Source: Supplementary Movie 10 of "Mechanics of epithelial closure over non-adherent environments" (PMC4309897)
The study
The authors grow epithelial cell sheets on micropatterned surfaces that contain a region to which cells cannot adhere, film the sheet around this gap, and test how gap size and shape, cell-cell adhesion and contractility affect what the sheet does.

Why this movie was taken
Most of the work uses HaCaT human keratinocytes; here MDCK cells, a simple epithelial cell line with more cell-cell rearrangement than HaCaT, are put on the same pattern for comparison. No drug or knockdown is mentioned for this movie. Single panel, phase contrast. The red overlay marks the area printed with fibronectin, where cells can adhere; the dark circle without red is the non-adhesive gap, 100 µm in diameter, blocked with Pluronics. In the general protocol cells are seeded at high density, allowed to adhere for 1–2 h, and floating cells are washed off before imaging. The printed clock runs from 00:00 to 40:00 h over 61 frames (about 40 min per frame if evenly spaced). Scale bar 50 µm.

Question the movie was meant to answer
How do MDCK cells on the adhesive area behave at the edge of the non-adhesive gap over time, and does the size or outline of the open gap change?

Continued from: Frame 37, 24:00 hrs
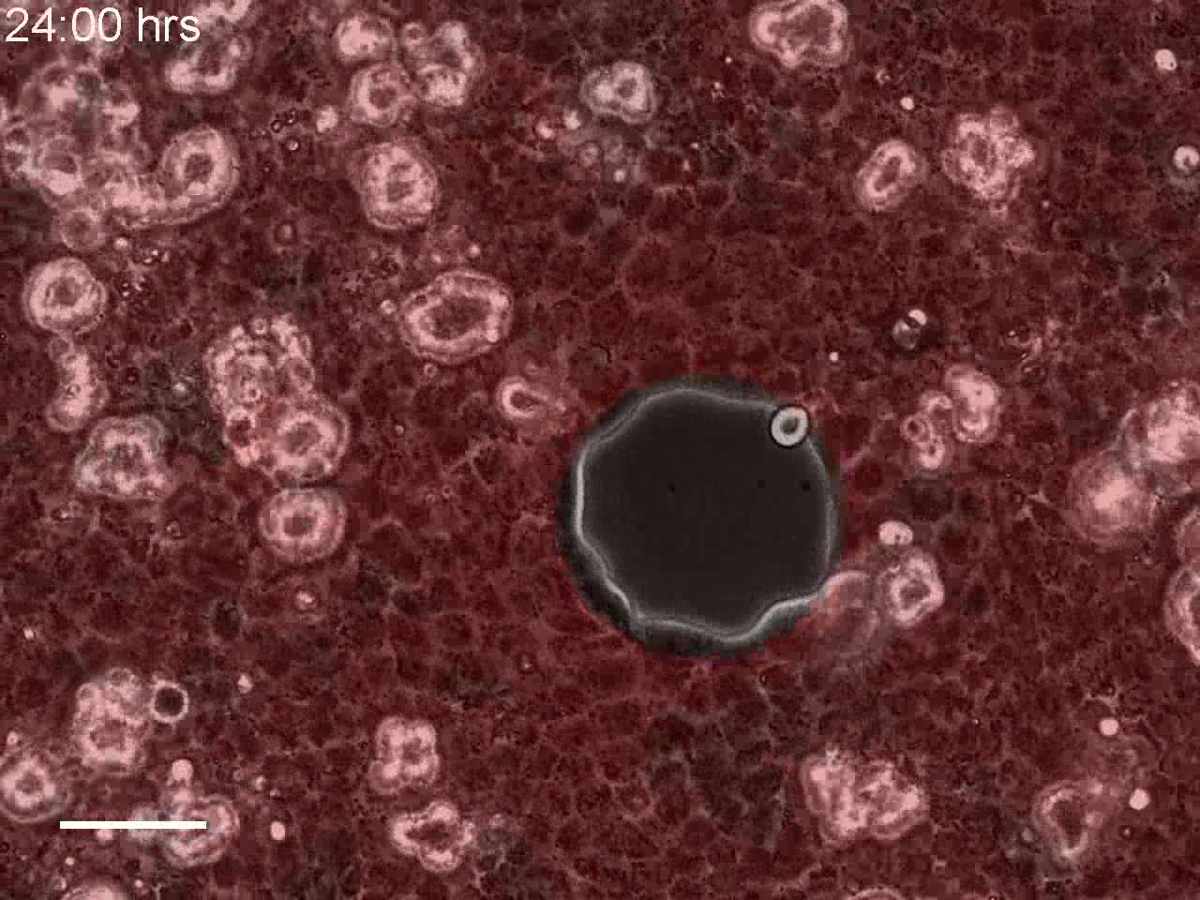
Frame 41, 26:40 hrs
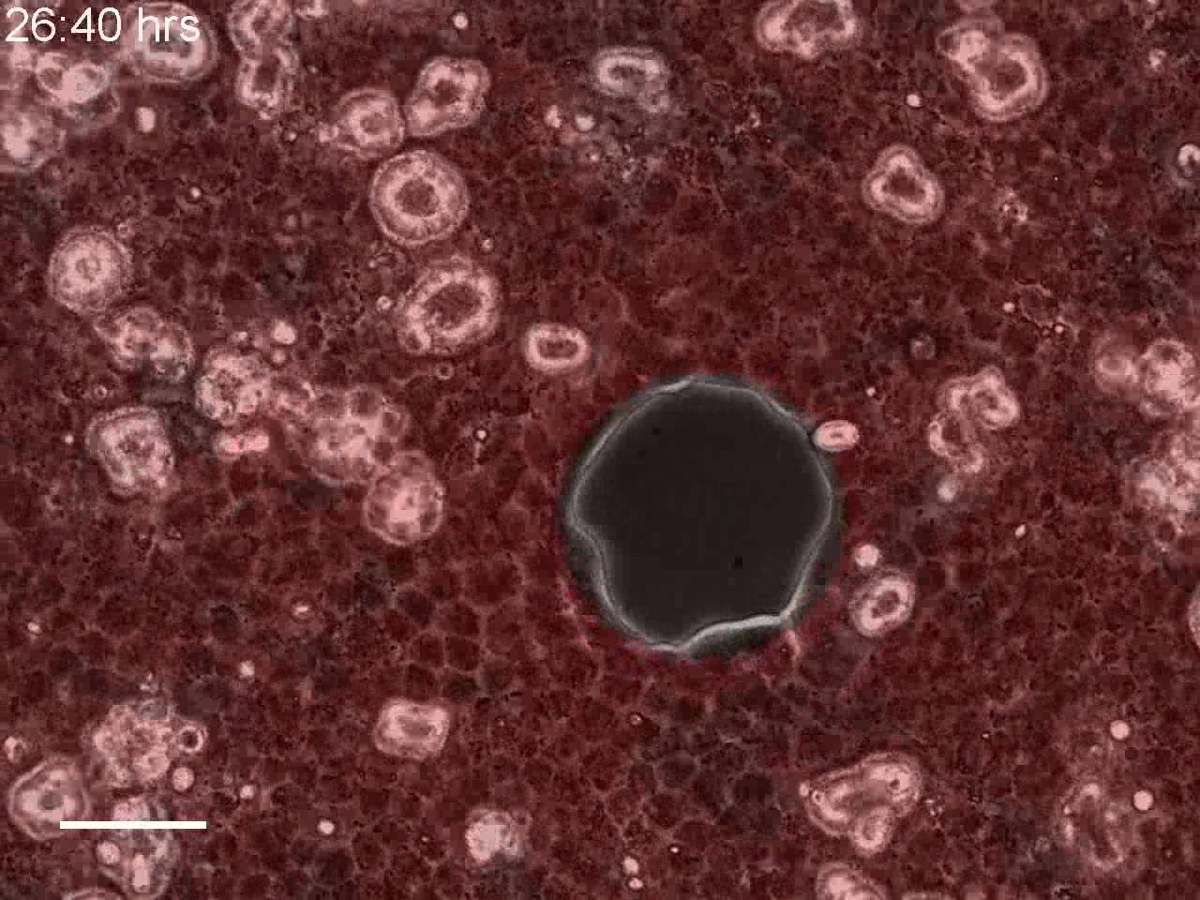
The sheet has halted its retreat and is extending over the Pluronics again, but only in places, so the opening becomes more angular with little clear change in area. At 24:40 a straight chord, about 10 µm deep, runs along the upper margin to the round body at the rim; it holds at 25:20 and has largely withdrawn by 26:40. A small curled lobe on the lower margin at 24:40 broadens, and by 26:00 the edge there has straightened into a chord that stands about 10 µm inside the boundary at 26:40. The lower-left margin also bows in by about 10 µm, while a corner between them stays near the fibronectin. A protrusion that widens and is then pulled straight between anchors fits push followed by edge tension; no cable is resolved.

Behind the chord, the smooth outline fades and radial cell borders remain, again consistent with a spreading cell or collapsed blister.

The round body in the gap slides along the rim and moves onto the sheet by 26:00, so loosely held cells can be carried back. On the layer, one large aggregate loosens into a chain, while others round up, showing that cadherin-based clumps keep rearranging.

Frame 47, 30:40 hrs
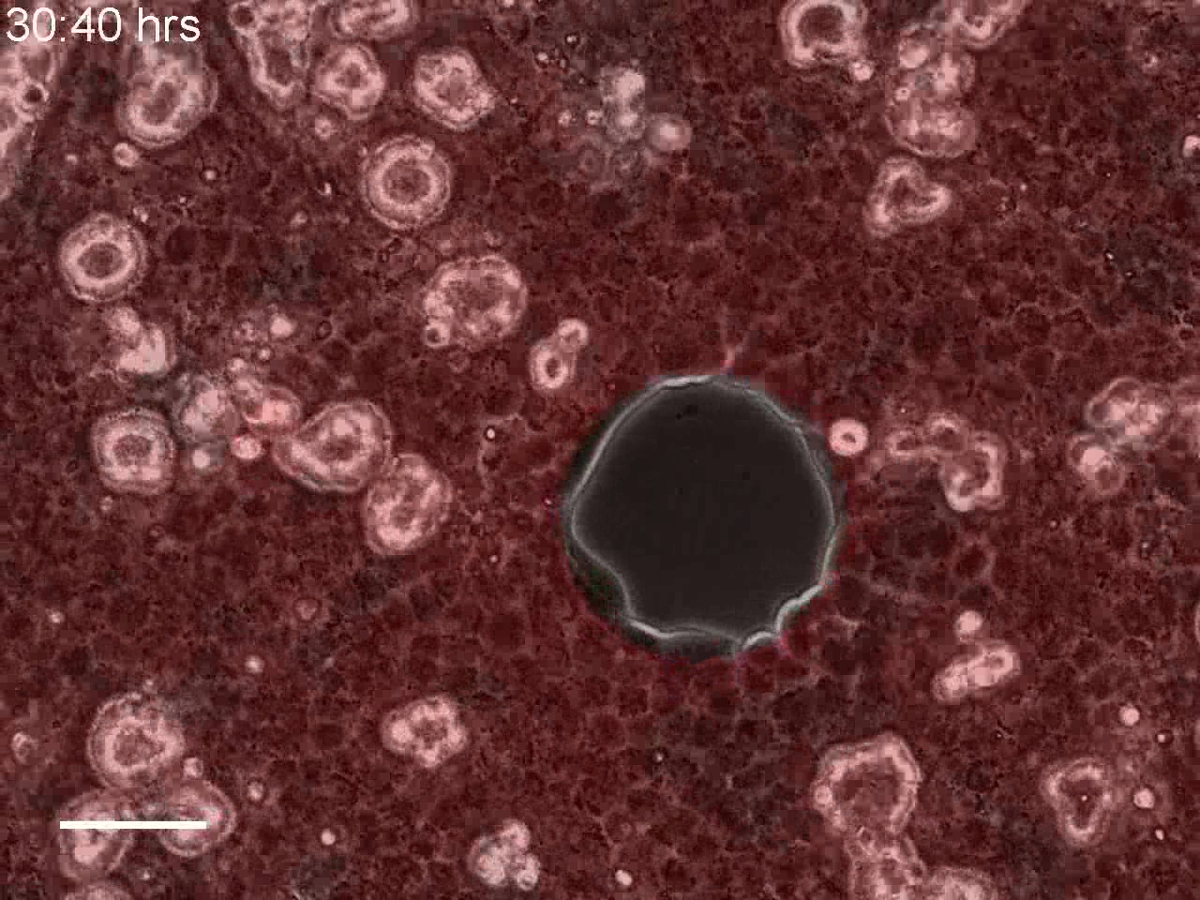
The sheet is still trading ground along its suspended edge, without closing the gap. The lower chord, about 10 µm deep at 26:40, breaks up by 27:20 and has mostly withdrawn by 28:00. A new straight edge spans the bottom of the gap at 28:40, and by 30:40 it meets a lower-left chord, each standing roughly 8–10 µm inside the boundary. The rest of the margin stays close to the fibronectin, so the open area changes little.

Where the old chord gave way, small curled lobes persist from 28:40, separated by cusps near the boundary. Each is about a cell wide, so single cells or pairs may be bulging between separate anchors; edge tension alone would not curl them inward.

A surplus ring on the layer moves about 40 µm away from this margin, then becomes an elongated group, while the raised cell at the rim shifts only slightly. The ring's movement may reflect its own motion as well as sheet flow, which weakens my use of raised bodies as flow markers.

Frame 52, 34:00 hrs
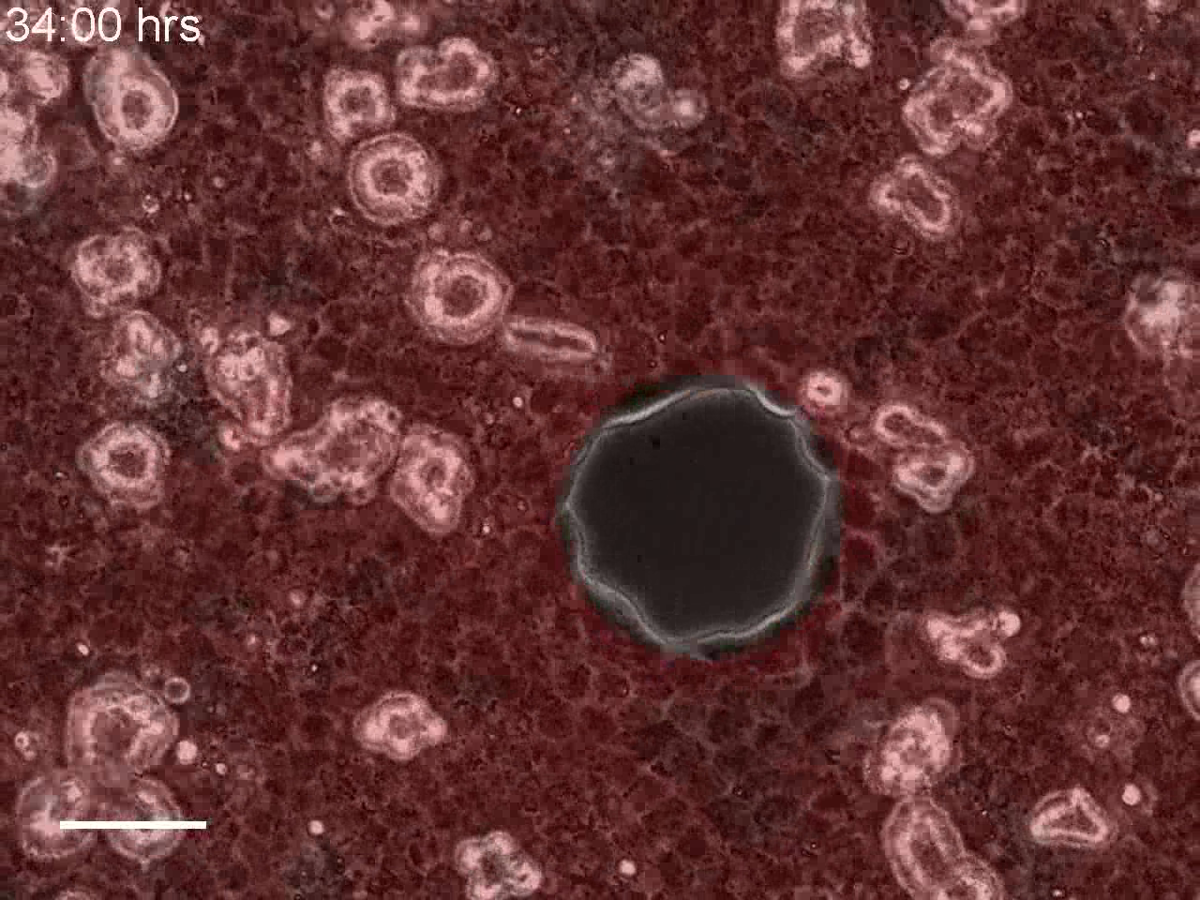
The sheet is spreading its overhang around more of the rim without closing the gap. The deep lower-left chord has withdrawn to small scallops by 32:00. By 32:40 the margin nearest the raised rim cell's side bows inward, then straightens into longer arcs about 5-8 µm deep. By 34:00 shallow arcs separated by cusps line most of the circle, while the bottom margin has drawn back to the boundary. The open area changes little. The bulge that then straightens again suggests local protrusion or crowding followed by edge tension between anchors.

Behind the lower-right margin, large polygonal cells with clear borders stand out from 31:20, probably flatter or more stretched than their neighbours. The radial border above the gap fades by 32:40, so strain may be shifting around the rim.

The raised cell slides nearly 20 µm along the rim without spreading. Ring-like clumps keep changing shape, and a small pair separates, then becomes an elongated group, so their cadherin-based packing remains fluid.

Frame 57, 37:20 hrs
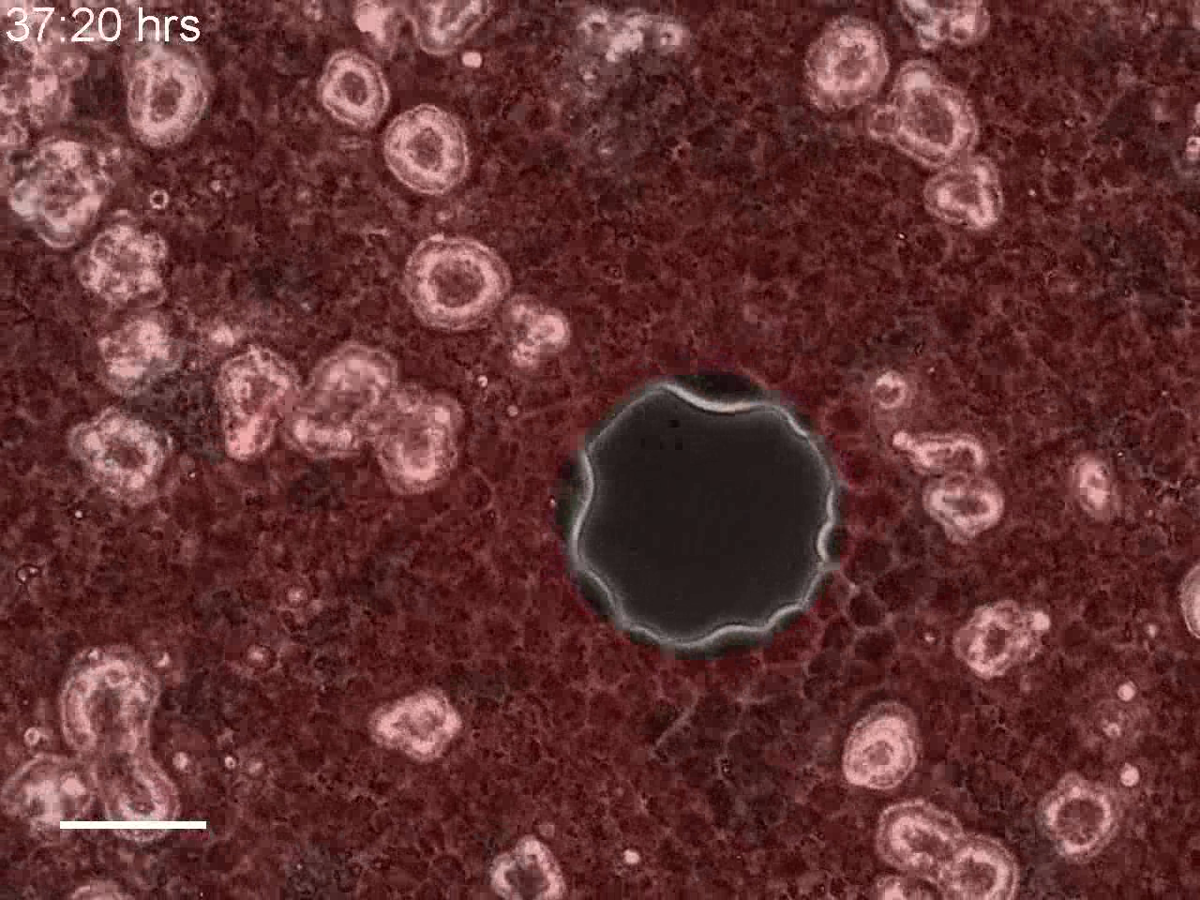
The sheet makes another advance over the Pluronics and loses it again, while its suspended edge breaks into separate inward bulges. Long, nearly straight edges dominate at 34:40. By 36:00 the top margin and the arc beside it bow inward; at 36:40 the top bulge is deepest, about 15 µm, and the opening falls to roughly three-quarters of the printed area. By 37:20 the top bulge has eased to about 10–12 µm and the upper-left edge has dropped back toward the fibronectin, leaving a bulge of about 8–10 µm on the left, and the opening regains about four-fifths of the circle. Shallower scallops and cusps line the bottom. Edge tension alone would not make these inward curves, so protrusion or crowding probably pushes cells out between anchored cusps; the quick loss shows that the gain was still not secured. Large, clearly bordered polygonal cells persist behind the lower-right rim, consistent with local stretch.

The raised cell beside the rim moves about 20 µm back over the sheet without spreading. The elongated group stretches toward the gap, separates into two round bodies by 36:00, then regroups, showing that its cell contacts remain reversible.

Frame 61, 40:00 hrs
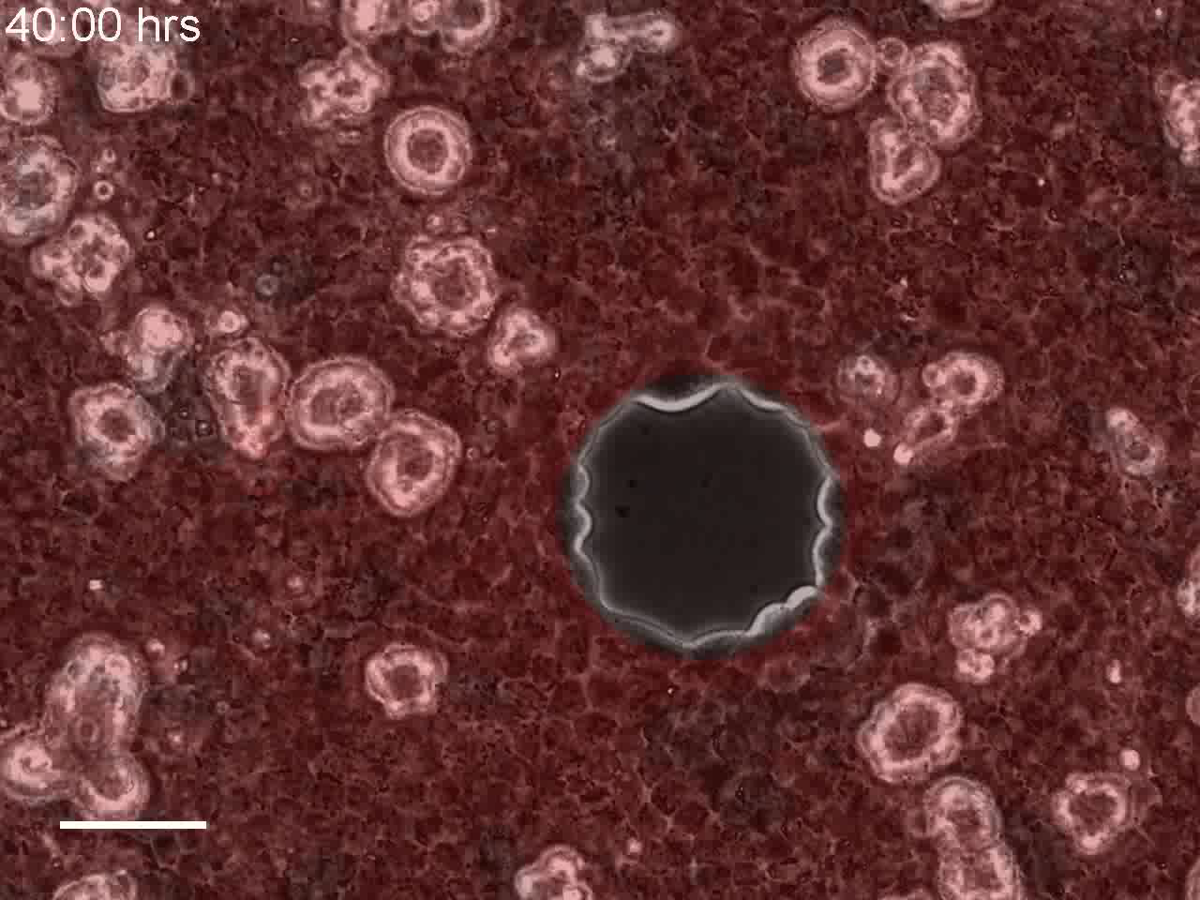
The sheet ends the 40 h with its edge still fluctuating over the Pluronics and the gap still open, only modestly smaller than the printed circle. The large left bulge splits into cell-sized scallops, while the top bulge shallows slightly and a cusp sharpens beside it. At the lower right, a thick lip swells by 38:40, then divides into rounded lobes by 40:00. Cells therefore still push outward locally between probable anchors, but gains are not secured. Without integrin grip, protrusion or crowding and edge tension seem to stay roughly balanced, though phase contrast shows neither force nor actin.

A smooth outline appears on the fibronectin behind the lobes by 39:20, again consistent with a large straddling cell or fluid-filled blister. The large polygonal cells there become less distinct by 40:00, so my "lasting local stretch" was too strong.

One surplus ring widens around its centre; lumen swelling or cell rearrangement could explain it. Another becomes lobed.

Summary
MDCK cells grip fibronectin through integrins and each other through cadherin junctions, but Pluronics offers no grip. A cell front over the gap must be held by neighbours or by its own rear on the fibronectin, and it probably loses ground when tension exceeds that support. By 00:00 the sheet already surrounded a fully open gap. A transient lobe at 01:20 flattened by 02:40. By 04:00–04:40 the edge overhung the Pluronics by about 15–18 µm on the side opposite that lobe, straightened into chords, traded ground until 09:20, and withdrew almost to the printed circle by 10:40–14:40. It advanced again from 15:20 to 22:40, retreated by 24:00, and then fluctuated, with a smaller advance at 36:40 lost by 37:20. Long chords fit edge tension between corners; inward bulges, commonest late, fit protrusion or crowding. Neither force nor actin is visible in phase contrast. Meanwhile the adherent cells packed into smaller polygons, and surplus cells on top joined the layer, left, or compacted into balls and rings.

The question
MDCK cells repeatedly extend over the non-adhesive gap but do not close it within 40 h. The opening changes outline (nearly circular at 00:00 and 11:20–14:40, a blunt polygon at 08:00 and 16:00, scalloped at 24:00 and 40:00) and its size rises and falls without net closure. Along the arc free of surplus cells, the open area is about 90% of the printed circle at the start and at 10:40–14:40, about 70% at 04:40, two-thirds at 22:40, three-quarters at 36:40 and just over 80% at the end. Overhangs reach 5–18 µm, about one cell width at most, and are lost within hours. In the study's HaCaT movies (Movies 1 and 9), sheets cover a 100 µm gap by about 14–17 h and cell borders appear across the gap. The movie answers clearly for this one gap. It answers only partly for MDCK cells generally: elsewhere, MDCK layers cultured about 3 days on fibronectin around 95 µm non-adhesive polymer circles formed domes of a size set by those circles (PMC10690596), and nothing here shows whether neighbour exchange prevents closure.

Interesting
First, the layer becomes visibly denser between 08:00 and 40:00, yet the gap stays open. Crowding alone may be insufficient for closure. I am fairly sure of the density change, less of its meaning. Blocking proliferation while tracking nuclei and gap area would test it.

Second, the edge shifts from long chords (08:00, 16:00) to scallops about a cell wide (24:00, 40:00). Tension shared along the edge may give way to cell-by-cell bulging as the layer crowds. The shape change is clear, though long edges recur until about 36:00; the cause is a guess. Live actin and myosin imaging, with laser cuts at chords and cusps, would test it.

Third, surplus clumps become smooth rings, and rounded outlines recur beside the gap (12:40–16:00, 24:00, 39:20). Rings may be lumen-forming cysts, and the outlines fluid-filled domes or large cells. Confidence is low. Confocal sections with podocalyxin staining, and ouabain to block fluid pumping, would separate these.

